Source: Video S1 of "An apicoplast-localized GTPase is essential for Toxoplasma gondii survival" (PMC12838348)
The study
The authors examine TgBipA, a Toxoplasma homolog of the bacterial GTPase BipA that localizes to the apicoplast, a four-membraned non-photosynthetic plastid. They use a line (TgBipA-iKO) in which rapamycin triggers deletion of the gene, and ask what the protein does in the parasite.

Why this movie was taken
It is the control for live imaging of the apicoplast; companion movies show parasites after rapamycin. The TgBipA-iKO parasites here still have TgBipA. They express APT1-emFP (apicoplast membrane marker, presumably green) and, transiently, FNR-RFP (apicoplast lumen marker, presumably magenta); the colours are not stated for the movie. Parasites grow inside human foreskin fibroblasts, which are not labelled. Single focal plane, 3.3 frames per second, about 30 s; the clock runs from 00m00s to 00m29s. The movie was probably deconvolved and bleach-corrected. The white box marks a region of interest; the scale bar length is not stated.

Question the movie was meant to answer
How are the membrane and lumen markers arranged relative to each other in control parasites, is there APT1 signal away from the apicoplast, and does anything move or change over 30 s?

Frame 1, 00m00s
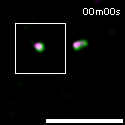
Two apicoplasts, each probably in its own *Toxoplasma* tachyzoite, hold both markers together, as expected while TgBipA is still present. The parasites and host fibroblast are unlabelled, so cell boundaries cannot be seen. In other work, this red-alga-derived plastid supplies isoprenoid precursors and fatty acids. Most of its proteins are nuclear-encoded and arrive through the ER: lumen proteins such as FNR-RFP cross all four membranes, whereas APT1, a transporter that exchanges phosphorylated carbon compounds, stays in the membranes and has been found in vesicles thought to deliver it. Bacterial BipA is a ribosome-associated GTPase, and the study asks what its homolog does here. This control sets the baseline for marker arrangement and movement.

The boxed apicoplast is compact, with an FNR-RFP core partly wrapped by APT1. Its neighbour is elongated, and FNR-RFP is concentrated at one end, with a weaker stretch toward the other; this could be normal shape variation, early division or tilt through the focal plane. In both, the lumen signal is offset toward the same side, so channel misalignment may contribute to the incomplete rim. Very faint APT1 specks lie elsewhere, including near the boxed organelle, but one frame cannot separate vesicles from background.

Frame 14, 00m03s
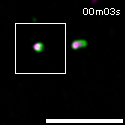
A small APT1-bearing structure travels and meets another one near the boxed apicoplast, while both apicoplasts keep their markers together. The traveller begins just inside the box and holds its place for about a second. It then moves away from the organelle by roughly one organelle width in a second or so, and by about two seconds it coincides with a fainter speck just outside the box. The joined speck is brighter than either was alone and then stays nearly still. This looks like two vesicles meeting, though overlap cannot be told from fusion and a focus change may add to the brightening. Neither carries visible FNR-RFP. In other work, APT1 vesicles move mostly by diffusion, with only a minority in directed runs [PMC10653800].

The speck beside the boxed apicoplast first sits like a bud on its edge, merges into the outline at about two seconds, and stands slightly apart again by the end, so it may touch the organelle repeatedly.

Both apicoplasts shift the same way by a small fraction of their width, probably with their parasites or host cell. FNR-RFP stays concentrated at one end of the elongated organelle. The lumen signal's offset within the APT1 rim varies from moment to moment in both, so a fixed channel misalignment cannot explain all of it. Neither divides.

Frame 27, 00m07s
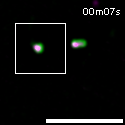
The faint APT1 speck beside the boxed apicoplast moves outward and then disappears, as the organelle itself draws up a small pointed corner on that side. The speck stays close to the organelle for about three seconds. Just before seven seconds it stands farther out by up to half the organelle's width, and the speck outside the box shifts inward and dims. For a few frames these APT1 signals lie in a row leading to the organelle. By the last frame the near speck is gone from its place and weak signal remains only against the new corner. A beaded tubule passing through focus, or separate vesicles that happen to line up, would both look like this. The speck could have jumped back to the organelle or left the focal plane, so fusion cannot be claimed.

Both apicoplasts stay intact and keep both markers. The elongated one swings slightly toward level while the boxed one shifts a little the other way, so shared drift does not explain all the motion; small turns of the parasites could. FNR-RFP's offset tends to change direction together in both organelles, which favours an imaging cause over lumen rearrangement. A dim FNR-RFP spot at the field's edge, without visible APT1, may be another, out-of-focus apicoplast.

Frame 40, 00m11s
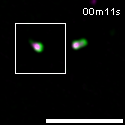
The boxed apicoplast draws out a narrow point from the corner where the faint APT1 signal met it. FNR-RFP comes to lie along the base of the point by about nine seconds, and by 11 seconds a dim APT1 tip reaches beyond it while the main body stays compact. Lumen marker entering the base favours an extension of the organelle itself over the vesicle arrival I considered earlier, although a vesicle could still sit at the tip. In other work, *Toxoplasma* apicoplasts elongate and retract through actin and the motor myosin F, so a pull on the membrane is plausible here. A slight tilt bringing a pre-existing tail into focus would look similar.

The elongated apicoplast rocks one way and then back, ending more tilted with a slight waist between its FNR-RFP-rich end and its APT1-rich end. This is flexing or turning, with no sign of division. A dim APT1 speck beyond it persists without visible FNR-RFP or clear travel.

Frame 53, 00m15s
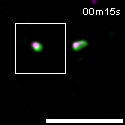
The boxed apicoplast loses its drawn-out point as the APT1 signal at its tip becomes a separate knob and parts from it. By 12 to 13 seconds the knob is distinct but a dim APT1 bridge still joins it to the body. The bridge weakens as the knob moves out, and just before 15 seconds it drops to background within a single frame step. The knob is then a very faint patch roughly half an organelle length away, while the body, still holding both markers, becomes rounder. This fits a narrow neck that thinned and broke, or a vesicle that touched the organelle and left; blur between two close objects could supply part of the bridge, and a tubule tilting out of focus could end it as abruptly. My reading of the whole point as a simple extension is therefore less secure. The departing signal carries no visible FNR-RFP, so nothing shows lumen being shed.

Near the elongated apicoplast, another faint APT1 speck appears from about 13 seconds and shifts irregularly, while the more distant speck persists. APT1 away from the organelle therefore occurs with TgBipA present. FNR-RFP briefly spreads along the elongated organelle, then concentrates at the same end again, without division.

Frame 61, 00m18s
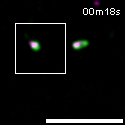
The boxed apicoplast draws out a blunt point again, toward the dim APT1 patch that had separated from it, and the whole organelle moves that way by about a quarter of its width. The patch lingers nearby rather than travelling off, so the gap narrows mainly because the organelle approaches. From about 17 seconds FNR-RFP lengthens along the same axis, and by 18 the patch is stretched along that line with only a very dim gap between. The distant speck beyond the elongated apicoplast holds its place meanwhile, so drift of the whole field does not explain the approach. This repeat alignment revives the idea of a thin membrane tubule, partly out of focus, and weakens the reading that a vesicle simply left; a vesicle held close by is still possible. No lumen marker is visible in the patch.

The elongated apicoplast levels out and its outline is slightly waisted, with APT1 around both ends and FNR-RFP still mostly in one: flexing or turning, not division. The APT1 speck beside it persists until about 17 seconds, then almost fades.

The FNR-RFP spot at the field's edge is now in fuller view yet still lacks visible APT1, so my suggestion of an out-of-focus apicoplast is less secure.

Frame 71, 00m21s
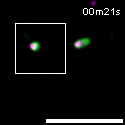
The boxed apicoplast pulls its taper back and rounds up within about a second, fully compact by 20 seconds, while the APT1 patch stays close by. The patch contracts to a brighter dot just after 18 seconds, then lengthens again into a faint streak pointing at the organelle. Because the patch remains visible as the taper disappears, the whole structure tilting out of focus is a weaker explanation. A tethered vesicle or a tubule too thin to see along its length both still fit, and no visible FNR-RFP enters the patch. This second retraction suggests that the body is flexible, and intermittent pulling could cause it, though the pulling machinery is unlabelled.

The elongated apicoplast tilts again and moves away from the boxed one by about a third of its own width. The boxed organelle hardly shifts from start to end of this interval and the distant APT1 speck stays where it was, so this is not drift of the field; the organelle, or the parasite holding it, moves on its own. Its FNR-RFP still favours the same end, without division. The APT1 speck beside it, nearly lost earlier, returns faintly from about 19 seconds, so its earlier fading was probably movement through focus rather than loss.

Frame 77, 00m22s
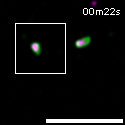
The boxed apicoplast now lengthens on the side opposite the APT1 patch. It is round at 21 seconds, bulges within about a second and becomes a teardrop by 22. FNR-RFP stretches along the same axis but stops short of the APT1-rich tip. A pull from the patch alone would not produce a point on this side, so either the body is drawn from different directions at different times, plausibly by the actin and myosin F system, or a short rod first seen nearly end-on is tipping into the focal plane. Tilting deserves more weight than I gave it, at least for the body.

The APT1 patch shrinks from a streak to a dot and stays put, without visible FNR-RFP or a detectable link, which slightly favours a separate vesicle over a tubule.

The elongated apicoplast keeps its tilt, with APT1 outlining a clearer rim around FNR-RFP at the same end. Neither organelle shows division.

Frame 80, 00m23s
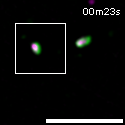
The boxed apicoplast holds its teardrop for most of this second, then eases toward an oval as the blunt APT1-rich tip shortens slightly. It stays lengthened along the same axis, so the new shape lasts longer than the quick points drawn out earlier. A relaxing membrane or a rod tipping slightly back would both look like this, and one second cannot separate them. The nearby APT1 patch stays a dot, without visible FNR-RFP or a link to the body. Its indifference to the body's change in shape again slightly favours a separate vesicle.

In the last frame, FNR-RFP sits further to one side in the boxed apicoplast but hardly changes place in the elongated one. Because the displacement is smaller than the frame-to-frame scatter between the channels, it is not evidence that lumen moves inside the plastid. The lone FNR-RFP spot moves along the field's edge by more than either apicoplast does, so it probably belongs to something that moves separately. The elongated apicoplast keeps its tilt and uneven FNR-RFP, with no division, and the APT1 specks beside and beyond it persist.

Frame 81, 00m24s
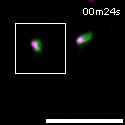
Both apicoplasts, the APT1 patch and specks, and the lone FNR-RFP spot all jump the same way within a single frame step, about 0.3 s, by roughly a third of an organelle's width. Movement this abrupt, shared by structures that probably lie in different parasites, points to a jolt of the host cell or stage, not to transport of individual organelles. The patch keeps roughly its place relative to the boxed apicoplast, still without visible FNR-RFP or a link.

In the boxed organelle, APT1 now curves like a bean around one side of FNR-RFP, and in both organelles FNR-RFP reaches past the APT1 rim on the same side. Lumen cannot lie outside its own membranes, so this is best read as channel offset, probably worsened by movement between exposures. The bean shape may therefore not be a true change in the membrane.

Faint APT1 tails trail from both apicoplasts toward where they were a moment before, and the speck beside the elongated one becomes a streak toward it. Because these lie along the jump, smearing during the exposure explains them better than new tubules. Neither apicoplast shows division.

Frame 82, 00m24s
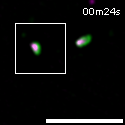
Both apicoplasts, the APT1 patch and the distant speck move back again within a single frame step, about 0.3 s, and come to rest close to where they were before the jump. A displacement that reverses this fast is a brief jolt of the cell or stage, not drift and not transport. The patch keeps its distance from the boxed apicoplast, with no visible FNR-RFP or link.

The boxed organelle's bean shape disappears: APT1 again forms a teardrop around most of FNR-RFP, which still protrudes slightly on one side. In the elongated apicoplast, APT1 once more closes around the FNR-RFP-rich end. Recovery of both rims at once supports motion between channel exposures as the cause of the distortion, rather than membrane remodelling.

The faint APT1 tails vanish too, as expected for blur made by movement during the exposure. The streak beside the elongated apicoplast is again a faint dot, so it was not a lasting tubule. The boxed organelle keeps the lengthened shape it had before the jolt, so that change in form is independent of it. Neither organelle divides.

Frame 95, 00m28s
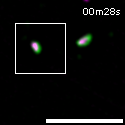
The boxed apicoplast lengthens further on the side away from the APT1 patch, then shortens. Its teardrop narrows until about 27 seconds, when the organelle is roughly 1.7 times as long as wide, with FNR-RFP reaching into the base of the APT1-rich tip. By 28 seconds it has lost part of that length and is a plump oval, still longer than when it was round. A slow draw-out and faster recoil would suit intermittent pulling on a flexible organelle, perhaps by actin and myosin F, but a rod tipping through focus still fits.

The APT1 speck outside the box edges inward, and from about 25 seconds faint APT1 signal appears along the line between it and the patch. For several frames this looks like a dim strand joining the two, which suggests a thin tubule or a row of small vesicles. The patch itself fades and ends slightly closer to the organelle, without visible FNR-RFP or a link to it.

In the elongated apicoplast, APT1 closes fully around the FNR-RFP-rich end. The APT1 speck beside it strengthens and persists without joining it, so it is probably a real structure moving into focus.

The lone FNR-RFP spot creeps along the field's edge while both apicoplasts nearly hold their places, so shared drift cannot explain it; a separately moving parasite or organelle could. Neither apicoplast divides.

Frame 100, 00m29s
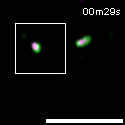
The boxed apicoplast goes on shortening into a compact oval, drawing out no new point, and APT1 still wraps one side of its FNR-RFP core. It does not return to the nearly round outline it had at 20 seconds. The APT1 patch brightens again and sits slightly farther off, so its earlier fading was probably movement through focus. Faint APT1 still appears at times between the patch and the speck farther out. With no visible FNR-RFP and no link to the apicoplast, the patch best fits a separate vesicle, perhaps one of several on a shared path, though a thin tubule is not excluded.

The elongated apicoplast levels out slightly, with at most a trace of a waist. FNR-RFP again runs as a weaker strand into the second end, as it did at the start, which suggests one continuous lumen that flexes or turns rather than divides. The speck beside it dims while the distant one persists, and the lone FNR-RFP spot passes out of the field.

Over 30 seconds with TgBipA present, both apicoplasts keep lumen and membrane markers together, change shape within seconds, and coexist with a few faint, lingering APT1 structures that lack detectable lumen marker. No fusion with an apicoplast and no division is seen.

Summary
*Toxoplasma* keeps a non-photosynthetic plastid that, in other work, makes isoprenoid precursors and fatty acids and imports most of its proteins through the ER. Here, with TgBipA present, two apicoplasts, probably in separate parasites, keep the lumen marker FNR-RFP and membrane marker APT1 together for 29 seconds. The boxed apicoplast is compact at first, draws out a point toward a faint APT1 structure by 11 seconds, and becomes rounder by 15 as a dim APT1 bridge to that structure disappears. It moves and tapers the same way by 18 and is round by 20–21. It then lengthens on the opposite side from 22, most at about 27, and is shortening again by 28–29. In other work, round interphase apicoplasts do not change shape, whereas elongating ones extend and retract through actin and myosin F [PMC10653800]. This organelle may therefore be entering elongation, or may be a rod tipping through focus. The elongated apicoplast rocks and, between about 15 and 21 seconds, the two organelles move apart while a distant speck stays put. At 24 seconds everything jumps and returns within two frames, a jolt rather than biology. The parasites themselves are unlabelled.

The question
The movie answers partly. The arrangement is fairly clear: APT1 surrounds or partly wraps an FNR-RFP core in both apicoplasts at every time, most completely around the elongated one near 28 seconds. Gaps in the rim, worst at 24 seconds, are probably channel offset. APT1 does occur away from the apicoplasts: a patch and an outer speck near the boxed one, and specks beside and beyond the elongated one, all without visible FNR-RFP. This matches other work, in which vesicles with apicoplast membrane proteins largely lack lumen marker [PMC4219833]. Some of these structures move: two meet at about 2 seconds, and others line up or join by a faint strand at 7 and 25–28 seconds. They are few here; companion movies after deletion of the gene, processed separately, show many more. Whether they are vesicles or thin tubules is unresolved. Shape and position change within seconds (11, 18, 22, 27 seconds), but a single plane cannot separate remodelling from tilt. No fusion with an apicoplast and no division is seen.

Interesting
1. The boxed apicoplast twice extends toward the same APT1 patch (11 and 18 seconds), a dim bridge is lost just before 15, and the patch stays nearby afterwards and later lines up with another speck. This could be a tethered delivery vesicle or a beaded tubule. Confidence is low to moderate; fast volumetric super-resolution imaging with an ER marker, or correlative electron microscopy, would test it.

2. The same apicoplast later lengthens on the opposite side, which suggests pulls from different directions. Confidence is low, because tilting fits too. Volumetric imaging with a centrosome or daughter-cell marker, with and without actin disruption or myosin F depletion, would show whether it is an elongating organelle and whether true length changes stop.

3. FNR-RFP stays concentrated in one end of the elongated apicoplast throughout, yet a weaker strand reaches toward the other end from the first frame to the last, varying from moment to moment. The lumen may be continuous but unevenly filled, or one end may be thinner. The unevenness is fairly certain, its cause is not; photobleaching one end, with a second lumen marker and bead-based channel alignment, would test it.

